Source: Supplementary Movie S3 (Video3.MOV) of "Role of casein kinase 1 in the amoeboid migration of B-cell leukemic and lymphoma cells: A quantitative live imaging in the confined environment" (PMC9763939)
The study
The authors inject human B-cell leukemia and lymphoma cell lines, or primary leukemic cells, under a layer of agarose gel, which confines these usually non-adherent cells against the bottom of the well. They film them live, track them, and test chemokines, VCAM1 coating and inhibitors of casein kinase 1 or ROCK.

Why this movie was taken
It is part of the basic description of four cell lines under confinement. This one shows MAVER-1, a mantle cell lymphoma line; no inhibitor, chemokine or coating is mentioned for it. It is a single grayscale bright-field view (40x objective, 37°C, 5% CO2) with no fluorescent marker. The file opens with a title card. Frames are 2 s apart, 80 frames in all; the printed clock reads 02:38 (min:s, although labelled "sec") at the end. Scale bar 20 µm.

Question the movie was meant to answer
What shape do MAVER-1 cells take under agarose confinement, and how do their outlines and positions behave over time?

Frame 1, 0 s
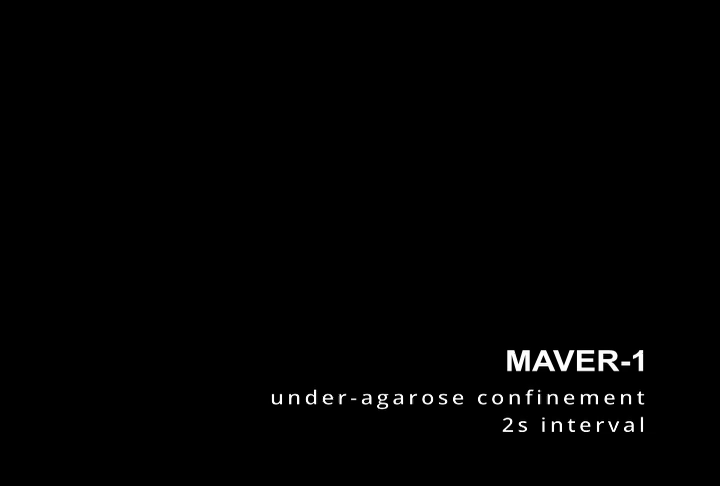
MAVER-1 cells are malignant B lymphocytes from a mantle cell lymphoma, and in ordinary culture such cells float, rounded and barely attached. Here they have been injected between the well bottom and an agarose gel, which presses on them from above. A lymphocyte under such pressure has a large nucleus, a thin actin cortex under tension from myosin II, and a membrane with spare folds. In other confined, weakly adherent cells, flattening raises cortical contractility, driven largely by ROCK. Pressure can then push membrane off the cortex as a bleb within seconds, and actin reassembles beneath it and pulls it back over tens of seconds. Alternatively, Arp2/3-driven actin can extend a flat lamella. If one side stays dominant as the front and cortex flows rearward, friction against the two surfaces can carry the cell forward without strong integrin adhesion.

The movie asks which of these behaviours MAVER-1 shows with no added chemokine, VCAM1 or inhibitor: whether cells polarise and travel, or only reshape their edges in place. Sampling every 2 s is fast enough to follow individual protrusions. This frame is only the title card, so no cell is visible yet and their shape, polarity and motility remain unknown.

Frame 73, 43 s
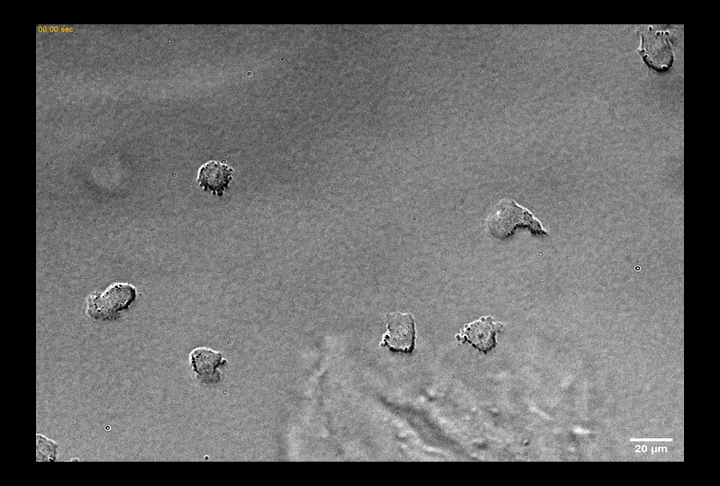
The MAVER-1 cells are already in different mechanical states as recording begins (the printed clock reads 00:00). One cell is nearly round, about 16 µm across, and ringed by small knobs, while others are angular, notched or two-lobed with knobs clustered on certain edges. These knobs are probably small blebs, where pressure has lifted membrane off a contractile cortex, but folded membrane or short retraction remnants could look similar; only their growth and withdrawal will tell.

The crescent-shaped cell looks the most polarised: a broad, smooth, low-contrast lobe, suggesting a thin actin-rich sheet, joins a narrow, rougher, high-contrast extension. In migrating lymphocytes a wide front and a narrow, myosin-rich uropod have this arrangement, so this cell may be front–rear polarised without added chemokine. Confinement therefore has not imposed one shape on all the cells. This is the first cell image, so no movement can be judged yet.

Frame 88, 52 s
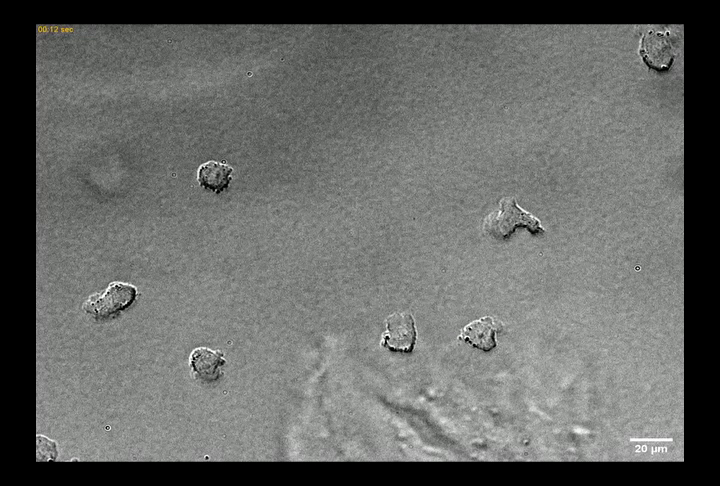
The cells are remodelling their edges within seconds, and the crescent-shaped cell is the best candidate for real travel. Its narrow tail tip draws in by roughly 2 µm while the broad, thin lobe at the opposite end creeps outward by 1–1.5 µm. This supports the front–rear reading, probably with actin assembly widening the front and myosin II pulling in the rear. A second lobe is also becoming distinct on the flank, so the front may be splitting rather than holding one direction.

The round cell stays put while its longest knobs shorten and its outline smooths, which fits cortex pulling in small blebs, although retracting membrane folds remain possible. The two-lobed cell's thin side changes outline, the notched cell pulls in its knobbed corner by about 1 µm, and the angular cell's square, thin end starts to round into a dome. Neighbours change in different directions, arguing against bulk drift or shifting gel. Twelve seconds is too short to establish sustained migration.

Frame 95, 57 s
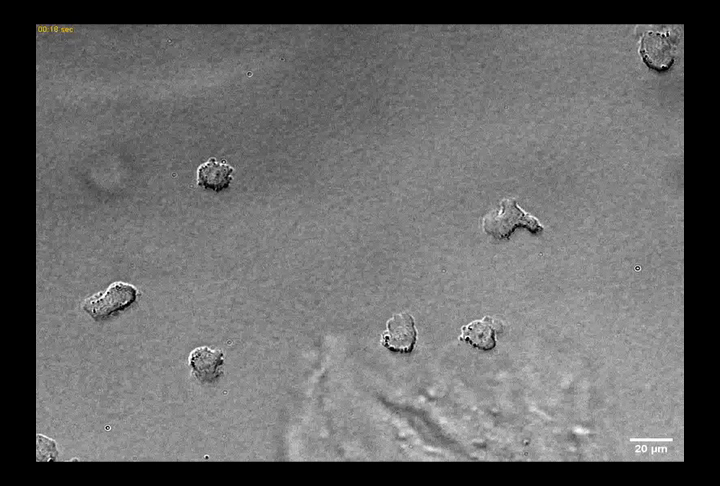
The round MAVER-1 cell now gives the clearest evidence of blebbing. A rounded knob, roughly 2 µm across, rises from its upper edge between the 14 and 16 s clock readings and is still there at 18 s, while the cell body stays in place. Such abrupt local growth fits pressure pushing membrane off a weakly attached patch of cortex, so the smoothing noted earlier was a brief phase rather than this cell settling down. Without an actin marker, a rapidly unfolding membrane pocket remains possible.

The crescent-shaped cell keeps moving the same way at both ends: its broad lobe advances by about half a micrometre and gains a crisper edge, and its rear follows by a little under 1 µm. These are small steps, but they continue the earlier ones, so the case for slow travel holds. The angular cell's thin end becomes a narrower dome and the notched cell's knobbed flank draws in, probably through cortical contraction. Apart from the crescent-shaped cell, the cells reshape their edges over these 6 s without clear displacement.

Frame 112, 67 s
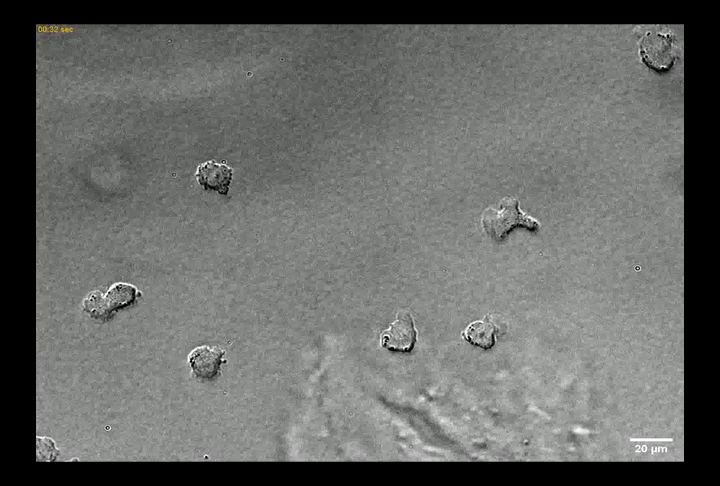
Most cells are switching which patch of edge is pushed out or pulled in, rather than committing to one direction. In the round cell, the upper knob seen at 16 s on the clock is mostly withdrawn by 32 s, and a new one about 3 µm across emerges on the opposite lower flank from 28 s. Growth followed by withdrawal within about 15 s strengthens the bleb reading, with cortex probably reassembling under one bleb as another patch gives way.

The two-lobed cell deepens its waist into a sharp cleft between a thin lobe and a thicker body. Local cortical contraction is a likely cause, though uneven spreading of the lobes could also sharpen it; nothing shows that the cell is dividing.

The crescent-shaped cell is the exception: it draws in its tail by about 1.5–2 µm and its centre shifts more than 1 µm toward the broad lobe, nearly 3 µm since recording began. Its broad edge advances only about half a micrometre in this interval and the flank lobe becomes more distinct, suggesting competing fronts while the rear keeps contracting. The angular cell's thin dome narrows and fades. The other cell bodies stay nearly in place.

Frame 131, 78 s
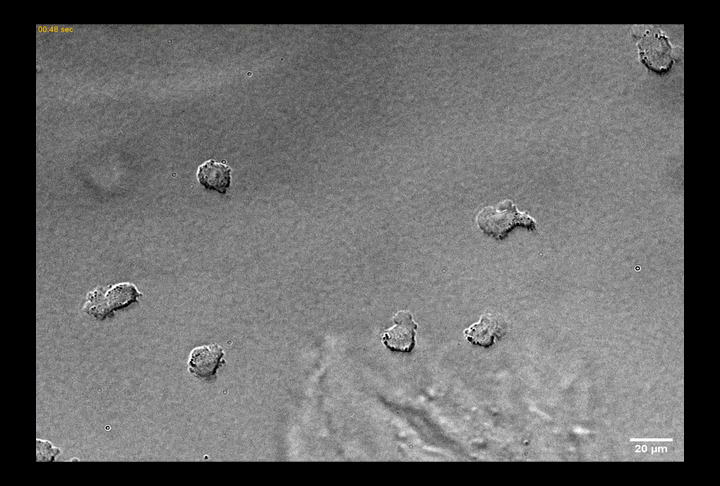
The crescent-shaped cell is resolving its competing fronts. Its broad, thin lobe advances by about 2.5–3 µm while the flank lobe shrinks and the gap between them fills in. The tail tip follows by 1–2 µm, becoming shorter and rougher, with fine spikes along one side that may be retraction fibres. With the earlier tail withdrawal, its centre has now moved about 4.5 µm in 48 s, so this is net travel at roughly 5 µm/min, probably through actin-driven spreading ahead and myosin II contraction behind.

The two-lobed cell partly refills its cleft and its thin lobe roughens, so the waist was a reversible constriction, which further weakens any suggestion of division. The angular cell pushes its fading dome back out as a crisp, rounded lobe above a narrow neck; cytoplasm squeezed past a contracted cortical ring could do this. The notched cell becomes more irregular as its body merges with its thin veil. The round cell stays put and smooths again, its lower knob shrinking but not gone.

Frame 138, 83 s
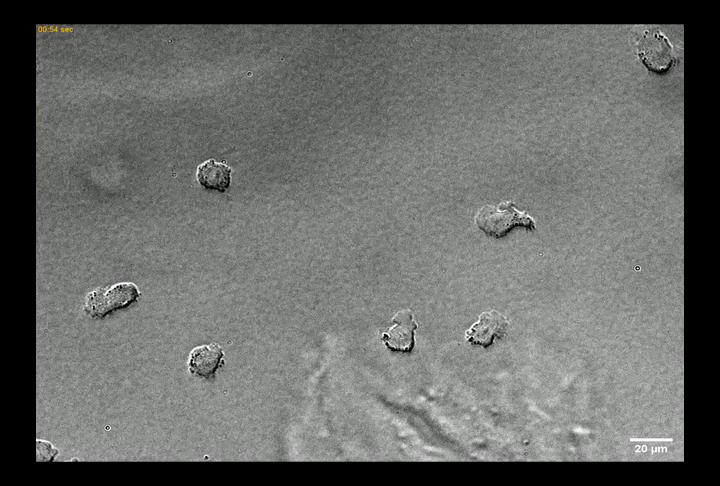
The formerly notched cell is now the clearest spreader: its faint veil fans out by about 1–2 µm on the side away from its knobbed edge and gains a defined, scalloped margin, while the knobbed edge barely moves. A thin sheet opposite a rough, high-contrast edge suggests this cell is polarising too, probably through actin-driven lamellar spreading rather than a bleb, which would usually look smoother and more domed.

The crescent-shaped cell keeps travelling. Its broad front gains about 0.7 µm, its rear follows by a few tenths of a micrometre, and its centre moves about 0.6 µm in 6 s, much the same rate as before. Its flank lobe flattens further and its lower margin smooths, so the surviving front is taking over.

The two-lobed cell continues to relax its waist into a shallow indentation, and small projections along its thin lobe draw in, leaving a smoother, bean-like outline. The angular cell keeps its domed lobe and narrow neck, a longer-lived protrusion than the round cell's earlier blebs. The round cell stays in place as its lower knob shrinks further, consistent with cortex pulling in a bleb.

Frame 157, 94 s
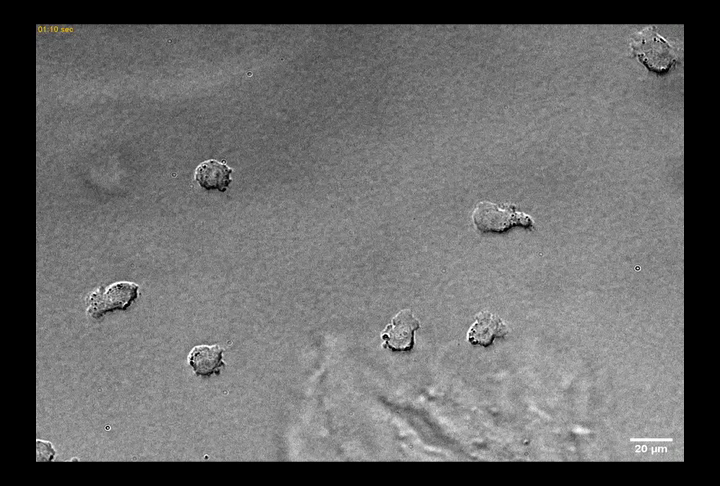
The crescent-shaped cell turns its front as it travels. Its broad lobe bulges toward the flank where the second lobe stood and creeps forward by about 1 µm, while the opposite margin draws in by about 2 µm. The cell straightens into a pear shape as the flank lobe breaks down into small knobs beside the neck. Actin assembly probably shifted to one side of the lobe as cortex contracted on the other. The tail tip follows by a little under 1 µm, and the cell's centre has now moved about 7 µm since recording began.

The angular cell shows the most abrupt event: between 54 and 56 s on the clock a smooth dome 3–4 µm wide swells from the bare edge between its neck and its flank knob. Growth within one 2 s step fits a bleb; it then slowly shrinks as the neck widens, probably because a contracted cortical ring relaxes.

The cell at the field's edge spreads a thin, irregular veil by about 3 µm on one side, while its knobbed lower margin holds still. The notched cell draws in its knobbed edge by about 1 µm, but its veil turns ragged without advancing. The two-lobed cell re-forms its cleft late in the interval, showing that the constriction recurs. The rounded cells stay put, their knobs clustered on one side.

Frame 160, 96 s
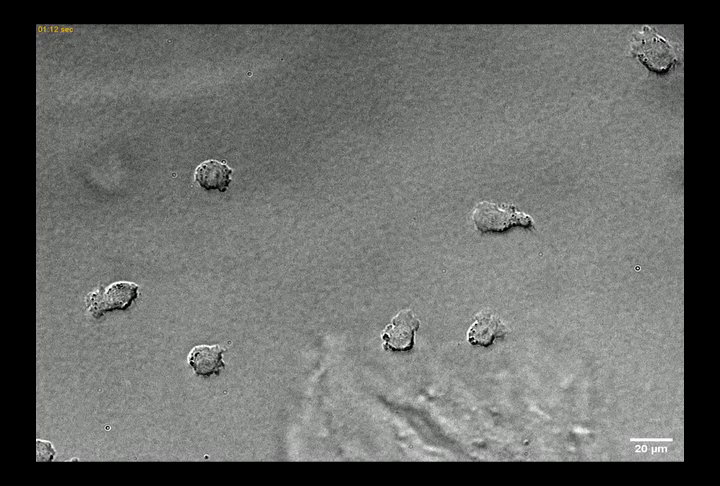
The cell at the field's edge inflates a bleb: within these 2 s a smooth, ring-edged dome about 3 µm across swells from its upper margin, where the veil's edge lay flat before. Growth this fast and this rounded fits pressure lifting membrane off weakly attached cortex better than actin-driven spreading.

The other cells change more slowly. The crescent-shaped cell shows no resolvable step, but at about 5 µm/min it would gain less than 0.2 µm here, so it need not have stalled. The two-lobed cell is pushing a faint, granular flap from the lower side of its thin lobe. The angular cell keeps its thin dome opposite a knobbed flank, where a small lower knob enlarges, and the notched cell keeps its ragged veil opposite its knobbed edge. Both probably maintain regional differences in cortical tension and actin assembly even while their outlines fluctuate.

Fine spikes stand out more along the crescent-shaped cell's lower margin and tail. They could be retraction fibres or microvilli, but this frame is slightly sharper, so they need not be new.

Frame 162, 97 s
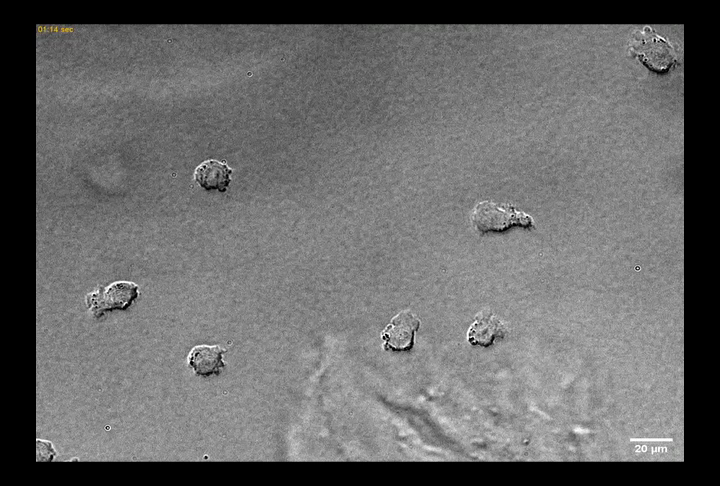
The bleb on the edge cell stays inflated and at most enlarges slightly, so its fast phase lasted only a frame or two. Expansion has slowed, perhaps because local pressure has fallen or because actin is starting to rebuild beneath the membrane; no marker distinguishes these.

The knobs on the angular cell's flank and around the lower rounded cell keep nearly the same positions and sizes. They are therefore not in the fast inflation phase of a bleb. They could be blebs already held by reassembled cortex, slowly retracting ones or longer-lived membrane folds, and this interval cannot separate those options. The two-lobed cell's faint lower flap keeps changing its outline.

The crescent-shaped cell keeps its broad front and narrow, rough tail, so its polarity persists even without a resolvable step. The fine spikes beneath its tail are fainter than in the previous frame, which reinforces the caution against reading them as newly formed retraction fibres.

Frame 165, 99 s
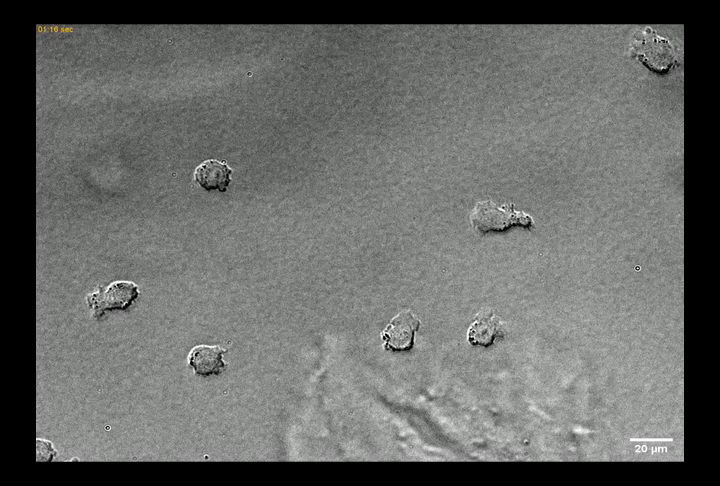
The crescent-shaped cell reworks its membrane where the broad front meets the narrow rear: a cluster of small knobs on the upper side of its neck, left where the flank lobe broke down, stands out more crisply and perhaps slightly farther, by up to about 1 µm. In migrating lymphocytes, cortex flowing rearward can gather and fold membrane near this junction, and a contractile neck can also raise small blebs. Either would fit here, but a modest focus change could sharpen knobs that were already faintly visible at 74 s on the clock, so new blebbing is only a possibility.

The front margin becomes more uneven without a resolvable advance, as expected if actin is assembling and withdrawing in small patches, and the tail tip stays put. Fine spikes beneath the tail are clear again, so their fading in the previous frame was probably optical rather than withdrawal.

Elsewhere, the edge cell's bleb begins to sink back, and the two-lobed cell's lower flap becomes more distinct, a slow, granular growth that fits actin-driven spreading better than a bleb. Cell bodies stay in place.

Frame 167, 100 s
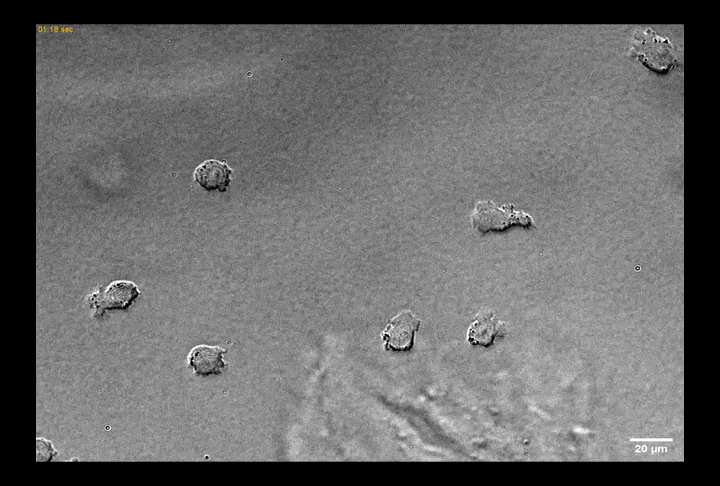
The edge cell is pulling its bleb back: the dome that swelled 6 s earlier is now a smaller knob. A fast rise followed by a slower fall is the time course expected if cortex rebuilds under the membrane and contracts, though in other cells full retraction can take a minute or more (PMC4632591), so this is a small, short-lived bleb.

On the crescent-shaped cell, the knobs along the upper side of the neck keep their height and contrast. Lasting over two frames makes a focus flicker less likely and real membrane bulging more likely. The broad front and narrow tail do not shift measurably.

The two-lobed cell keeps a smooth-backed, thicker body while its thin, knobbed lobe carries the growing granular flap, so protrusion stays at one end of this cell. The round cell keeps its upper and lower knobs in place. These differences between regions of one cell therefore persist, probably because local actin and myosin organisation turns over more slowly than the 2 s sampling.

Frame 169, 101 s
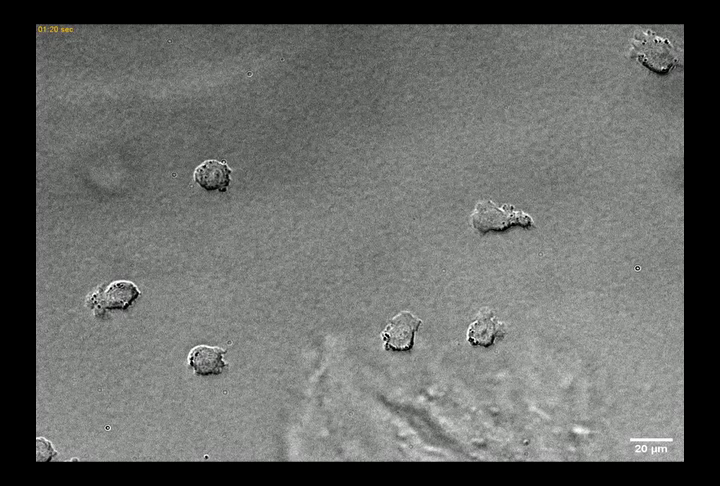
The two-lobed cell has turned its lower flap into a distinct, rounded, granular lobe, 3–4 µm across, built up slowly over about 10 s beside its thin end. This pace suggests actin-driven spreading, with slow cytoplasmic inflow also possible, and gives that end a third protrusion while the thick body holds still.

The angular cell's dome has a slightly crisper rim and may bulge outward on one side by a fraction of a micrometre, while the knobbed flank and thick base stay put. The shift is too close to frame-to-frame flicker to count as a new protrusion.

The lower rounded cell keeps a smooth arc on one side and two short, pointed projections on the other. They have not detectably grown or been pulled in over these 2 s, and their pointed shape suits membrane folds or retraction remnants better than freshly inflated, domed blebs. On the crescent-shaped cell the neck knobs start to share one rounded outline, which favours real bulging over flicker, and neither front nor tail takes a measurable step. The edge cell's bleb is nearly withdrawn.

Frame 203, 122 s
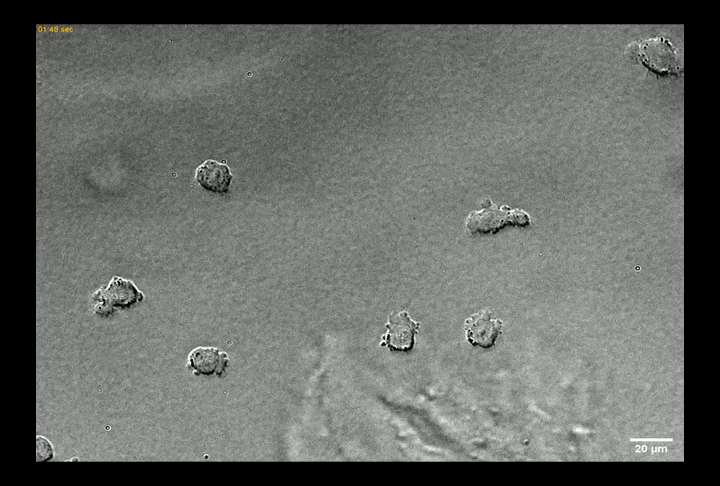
The crescent-shaped cell abandons its turn and pushes its front outward again. Over 28 s on the clock, the flank-side part of its broad lobe is drawn into a narrow stub, then a small knob, while the opposite front margin advances about 2–3 µm and the tail follows by only about 1 µm. The knobs on its neck merge by about 84 s into one smooth bleb roughly 4 µm wide, which then lasts. Actin assembly has probably shifted to the surviving front as cortex contracts around the losing one.

The two-lobed cell becomes a second candidate for travel: its thin end draws in by about 2 µm while the thicker body bulges about 2 µm on its upper side, becoming angular late in the interval. This could equally be one contraction squeezing cytoplasm across the cell.

The angular and notched cells withdraw thin flank sheets and replace them with clustered knobs, probably a local switch from spreading to contraction and blebbing. On the lower rounded cell, pointed projections give way to a domed bleb and smaller knobs. The cell at the field's edge pulls in its upper veil by about 3 µm. Most other cell bodies remain nearly in place.

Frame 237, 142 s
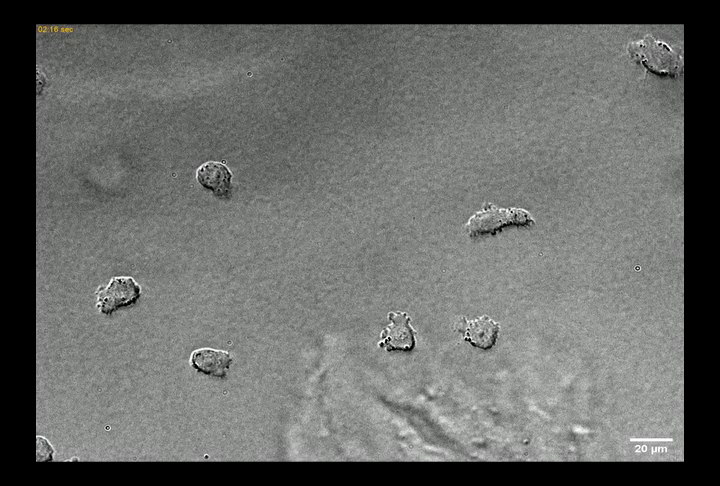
The round cell, which had only blebbed in place, is breaking symmetry. A faint, granular lobe grows about 2–3 µm from its lower flank over most of these 28 s on the clock while the opposite edge smooths. This slow growth fits actin-driven spreading better than a quick bleb, though sustained cytoplasmic pressure is possible. The lower rounded cell also loses its flank knobs and becomes an oval with a smooth back, shifting about 1.5 µm toward its thinner end.

The two candidates for travel diverge. The crescent-shaped cell halts: it fills its neck and pushes its former tail outward by 1–2 µm while its broad front stays put, so its polarity is less fixed than I suggested. The two-lobed cell keeps going: its thin end draws in by a further 1 µm or so and its thick end advances by a similar amount, so the earlier shift was held rather than undone and now looks more like slow travel than one squeeze.

The angular cell narrows its neck again, and the notched cell swaps its upper veil for a ragged side projection. A new cell's edge enters the field by about 4 µm, either true travel or just a protrusion, since its body remains out of view.

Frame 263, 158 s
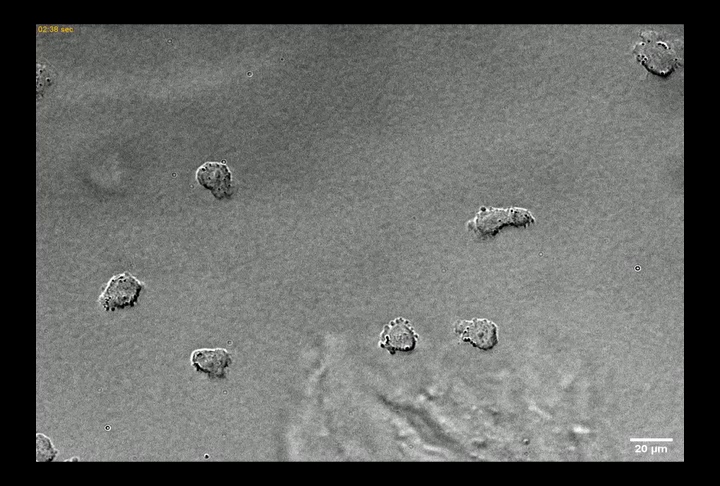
The MAVER-1 cells end the movie still switching protrusions. Over 22 s on the clock, the angular cell collapses its long-lived dome by about 3 µm and loses its neck, becoming a compact body ringed by knobs. Most of this happens within about 8–10 s, probably through cortical contraction that returned cytoplasm to the body.

The two-lobed cell draws in its ragged end while its opposite edge advances, both by 2–2.5 µm. This continues the same direction, so its centre has moved about 5.5 µm in the last 90 s, slow travel with a compact rather than crescent shape. The crescent-shaped cell withdraws most of its upper knobs and keeps a faint frontal veil, but neither end travels. The round cell's lower lobe becomes more distinct and advances by about 1 µm, and the lower rounded cell develops a notch instead of continuing its shift. The newly entering cell extends a further 3 µm into view, though its hidden body prevents distinguishing spreading from travel, and the cell at the field's edge raises a new thin lobe.

In these 158 s, confinement alone permits blebbing, spreading and transient polarity in place, and in two cells polarised travel of several micrometres that lasts a minute or more; whether any cell migrates for longer remains open.

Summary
The agarose presses these normally floating lymphoma cells into a thin space. Each cell's outline probably reflects a contest between actin-driven spreading, myosin-driven cortical contraction and blebs where membrane lifts off cortex (inferred; no marker). By clock time, cells already differed at 00:00, from round and knobbed to lobed. At 00:14–00:32 the round cell raised and withdrew one knob, and from 00:28 formed another opposite. From the start to about 01:48 the crescent-shaped cell travelled toward its broad lobe, losing a competing flank lobe and becoming a pear by 01:12, then stopped. Blebs swelled within single 2 s steps on the angular cell (00:56) and the edge cell (01:12), the latter nearly withdrawn by 01:20, while the two-lobed cell slowly grew a granular lobe. From about 01:10 to the end the two-lobed cell shifted steadily toward its thick end. By 02:16 the round cell grew a granular lobe. By 02:38 the angular cell had lost its dome and become compact and knobbed. All six whole cells measured stayed within about half a cell length of their starting positions.

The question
The movie answers it partly. Shape is clear: there is no single form. At 00:32, cells are round and knobbed, two-lobed, crescent-shaped, or compact with a thin veil, and by 02:38 most have changed form. Outlines fluctuate over seconds to tens of seconds through blebs, thin sheets and retractions. Positions divide the cells. The crescent-shaped cell's centre moves about 7 µm in 80 s (roughly 5 µm/min): its front gains about 9 µm and its rear about 8 µm by 01:48, then it stalls and its rear pushes back out by 1–2 µm. The two-lobed cell's centre moves about 5.5 µm in the last 90 s, its rear drawing in about 7 µm and its front advancing about 3 µm. The other four whole cells mostly reshape about nearly fixed bodies. Longer-term migration remains unanswered, with about seven well-seen cells and 158 s.

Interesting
1. The notched cell reverses its protrusive side: a thin veil lies on one side at 00:32 and 01:12, but a ragged projection lies on the opposite side at 02:38, with the body almost stationary. Front identity may be unstable without external cues. I am fairly confident of the reversal, not its cause. Image F-actin and myosin II reporters, with and without chemokine.

2. The angular cell swaps a long-lived dome, its rim already knobbed, for a compact body with knobs around its edge, mostly within 8–10 s. A global rise in contractility might convert spreading to blebbing. The shape change is clear; the mechanism is a guess. Use membrane and actin reporters, then inhibit ROCK or Arp2/3.

3. The crescent-shaped cell first shortens by about 2 µm as its rear leads, then lengthens by about 4 µm as the front outpaces the rear and, after 01:48, the rear pushes back out. Travel may end when rear contraction weakens and polarity is lost. The length change is clear; the cause is a guess. Follow myosin II at the rear through a stop, and test adhesion of the fine tail spikes, which vary with focus, by interference reflection imaging and integrin blockade.

